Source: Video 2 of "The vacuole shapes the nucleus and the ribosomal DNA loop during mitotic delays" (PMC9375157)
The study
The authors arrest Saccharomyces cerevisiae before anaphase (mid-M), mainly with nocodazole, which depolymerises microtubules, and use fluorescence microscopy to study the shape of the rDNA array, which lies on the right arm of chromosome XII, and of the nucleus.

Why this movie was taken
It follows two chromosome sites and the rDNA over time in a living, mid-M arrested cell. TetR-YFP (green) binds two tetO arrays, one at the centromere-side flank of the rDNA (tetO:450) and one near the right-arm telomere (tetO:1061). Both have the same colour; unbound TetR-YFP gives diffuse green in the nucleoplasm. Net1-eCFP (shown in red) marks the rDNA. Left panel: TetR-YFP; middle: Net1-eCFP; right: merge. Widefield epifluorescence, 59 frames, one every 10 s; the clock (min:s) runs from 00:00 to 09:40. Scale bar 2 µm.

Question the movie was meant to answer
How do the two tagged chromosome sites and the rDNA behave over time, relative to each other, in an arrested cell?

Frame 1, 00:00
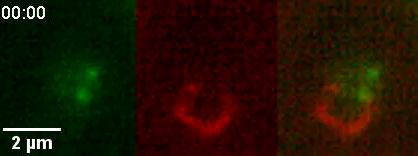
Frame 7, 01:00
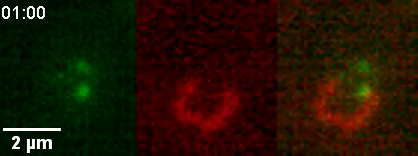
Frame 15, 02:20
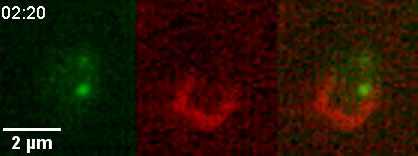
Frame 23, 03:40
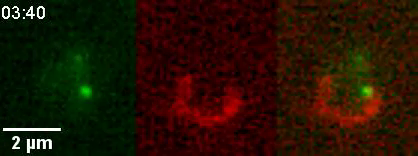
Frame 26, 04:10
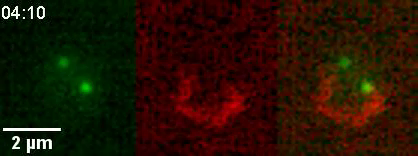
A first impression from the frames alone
The distal locus seems to move along a dome over the loop's mouth, as if sliding along the nuclear periphery, rather than roaming the nucleoplasm. Seen: in the displayed frames where the outer spot can be placed, its positions fall near one arc. It starts beside the flank (00:00-00:30), passes over the top of the mouth (01:00-04:10), reaches the loop's far end (05:10-06:00) and returns to the upper part of the arc (06:20 onward). By eye, most positions lie about 0.6-0.9 µm from a point near the middle of the diffuse TetR-YFP, and the spot rarely appears near that middle; 06:50-07:10 comes closest. Known: budding yeast telomeres can be held at the nuclear envelope, and this anchoring is reported to weaken late in the cell cycle. Inference: the large excursions may be sliding of a subtelomeric site along the envelope, so the site would be free along a surface but restricted radially. The long blurred spells (02:30-03:30, 08:20-08:50) would fit passage over the top or bottom of a curved surface. The notes treated the movement as free exploration of nucleoplasm. Crowding by other chromatin, projection and slow drift of the nucleus could also produce an arc.

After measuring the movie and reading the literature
A roaming chromosome end keeps to an arc
In one arrested yeast cell (1 of 1 filmed this way), the spot near the end of chromosome XII travels far, but mostly sideways along an arc; whether it slides on the nuclear envelope or is penned in by its chromosome and the bent nucleus cannot be told from this flat movie.

The claim is that the spot near the right end of chromosome XII does not wander through the nucleus but slides along its periphery, on a dome above the mouth of the rDNA loop. The test this needs, 3D position against an envelope marker, cannot be run here, and the indirect tests of a peripheral position came out null or against it. What stands, in one cell of one, is the arc.

I located the spot in all 59 frames after correcting about 0.3 µm of drift. Its path fits a circular arc to 0.12 µm while spreading about 0.5 µm (SD) along it, and its ten-second steps are twice as long sideways (0.22 µm) as radially (0.11 µm). The same holds relative to the flank spot, which is nearly static. Simulated walks of equal step inside the measured nucleoplasm, each given its own best circle, reached this anisotropy in at most 0.2% of runs. Only 1 of 59 positions lies in the inner, loop-side part. Spots injected in the middle were always recovered, so they would have been seen.

The meaning is open. The diffuse TetR-YFP forms a crescent over the mouth, as expected from the bent or doughnut nuclei in the paper, where the space under the loop is not nuclear. Nuclear shape may give part of the arc, but the measured outline alone does not reproduce the anisotropy. A further constraint is needed: the envelope, the pull of the 600 kb arm, or crowding. None was tested directly.

Against the envelope: blurred frames, which on a curved surface should project nearer the centre, do not (0.59 against 0.57 µm), though a tilted lobe could excuse this. Distance to the outer edge does not separate a surface from a filled volume (1.15 against 1.13). A brightness test for periphery gave P = 0.38, and avoidance of the lobe centre P = 0.07-0.20. In V9, tetO:1061 was in the outer third of projected area in 0 of 34 cell-frames from two cells, at an earlier stage. In its favour, candidate distal spots lie beside the Sec61 edge in 2 of 3 static V6 nuclei, by eye and with array identity inferred.

The paper says only that the telomere moves rapidly and extensively and plots static distances. A referee raised telomere-envelope attachment and the authors declined to pursue it. Tethering of telomeres at the periphery is established; its loss after replication is recalled, not read. Fast 3D tracking with an envelope marker, in wild type and yku70 cells, would decide.

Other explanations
1) Sliding along the nuclear envelope (about 30%). The tests it needs, 3D position against an envelope marker and an anchoring mutant, cannot be run on these files. For: 4:1 tangential to radial variance (1 of 1 cell); candidate distal spots near the Sec61 edge in 2 of 3 V6 nuclei, by eye. Against: blurred spells are not nearer the centre, although a lobe tilted in z could explain that; a volume-filling null gives the same median r/edge, 1.13 against 1.15; the quantile test for periphery is null (P = 0.38); 0 of 34 V9 cell-frames are peripheral, although at an earlier stage and in four-plane projection. Recalled, not opened: telomere anchoring is lost after replication.
2) Artefact of drift, fitting or detection (about 5%). Drift and flank subtraction leave the ratio unchanged, and injected central spots are always found.
3) Chance in one autocorrelated track of a freely roaming locus (about 5%). Matched walks give P of 0.002 or less for the anisotropy, but this is one cell, the test was chosen after seeing the arc, and the null domain is a blurred 2D proxy.

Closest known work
PMC9375157 (opened) is nearest: same movie; reports high mobility of the locus, not the arc or anisotropy. What is left as new is the direction of that motion in this one cell.
PMC12090705 (opened by keyword): same group, same tetO:450/1061 loci with an envelope marker; in the passages read they serve to score segregation, not to track position.
PMC4339684 (opened by keyword): review stating that telomeres are tethered at the periphery.
PMC8195609 (abstract only): peripheral yeast genes cycle on and off pores and move more slowly there; not a mitotic telomere.
PMC8656277 (abstract only): rapid curvilinear telomere motion in meiosis, actin-driven; different stage and mechanism.
PMC4096926 (abstract only): in a model of interphase nuclei, telomere attachment sets gene position only within 10 kb of the telomere; this array is roughly 17 kb from the chromosome end on the paper's map (1061 against 1078), so even an anchored telomere would hold it loosely.
Recalled and not read: Hediger et al. 2002 (anchored telomeres sliding along the envelope), Ebrahimi and Donaldson 2008 (release after replication). Two PMC ids tried from memory were not in the open collection.

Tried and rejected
A single broad Gaussian for the nucleoplasm was replaced by a measured template because the signal is a crescent. A brightness-quantile test for periphery was null (P = 0.38). Reading long blur as passage over the top or bottom of a shell was tested by blur against radius and not supported. Distance to the outer edge did not separate surface from volume. A first V9 depth table used a fixed threshold and mixed lobes; it was replaced by half-maximum masks. V6 could not be used for statistics because both arrays have one colour and there are only three static nuclei. Not run: a tethered-polymer null, and a null for the fixed-centre step ratios.

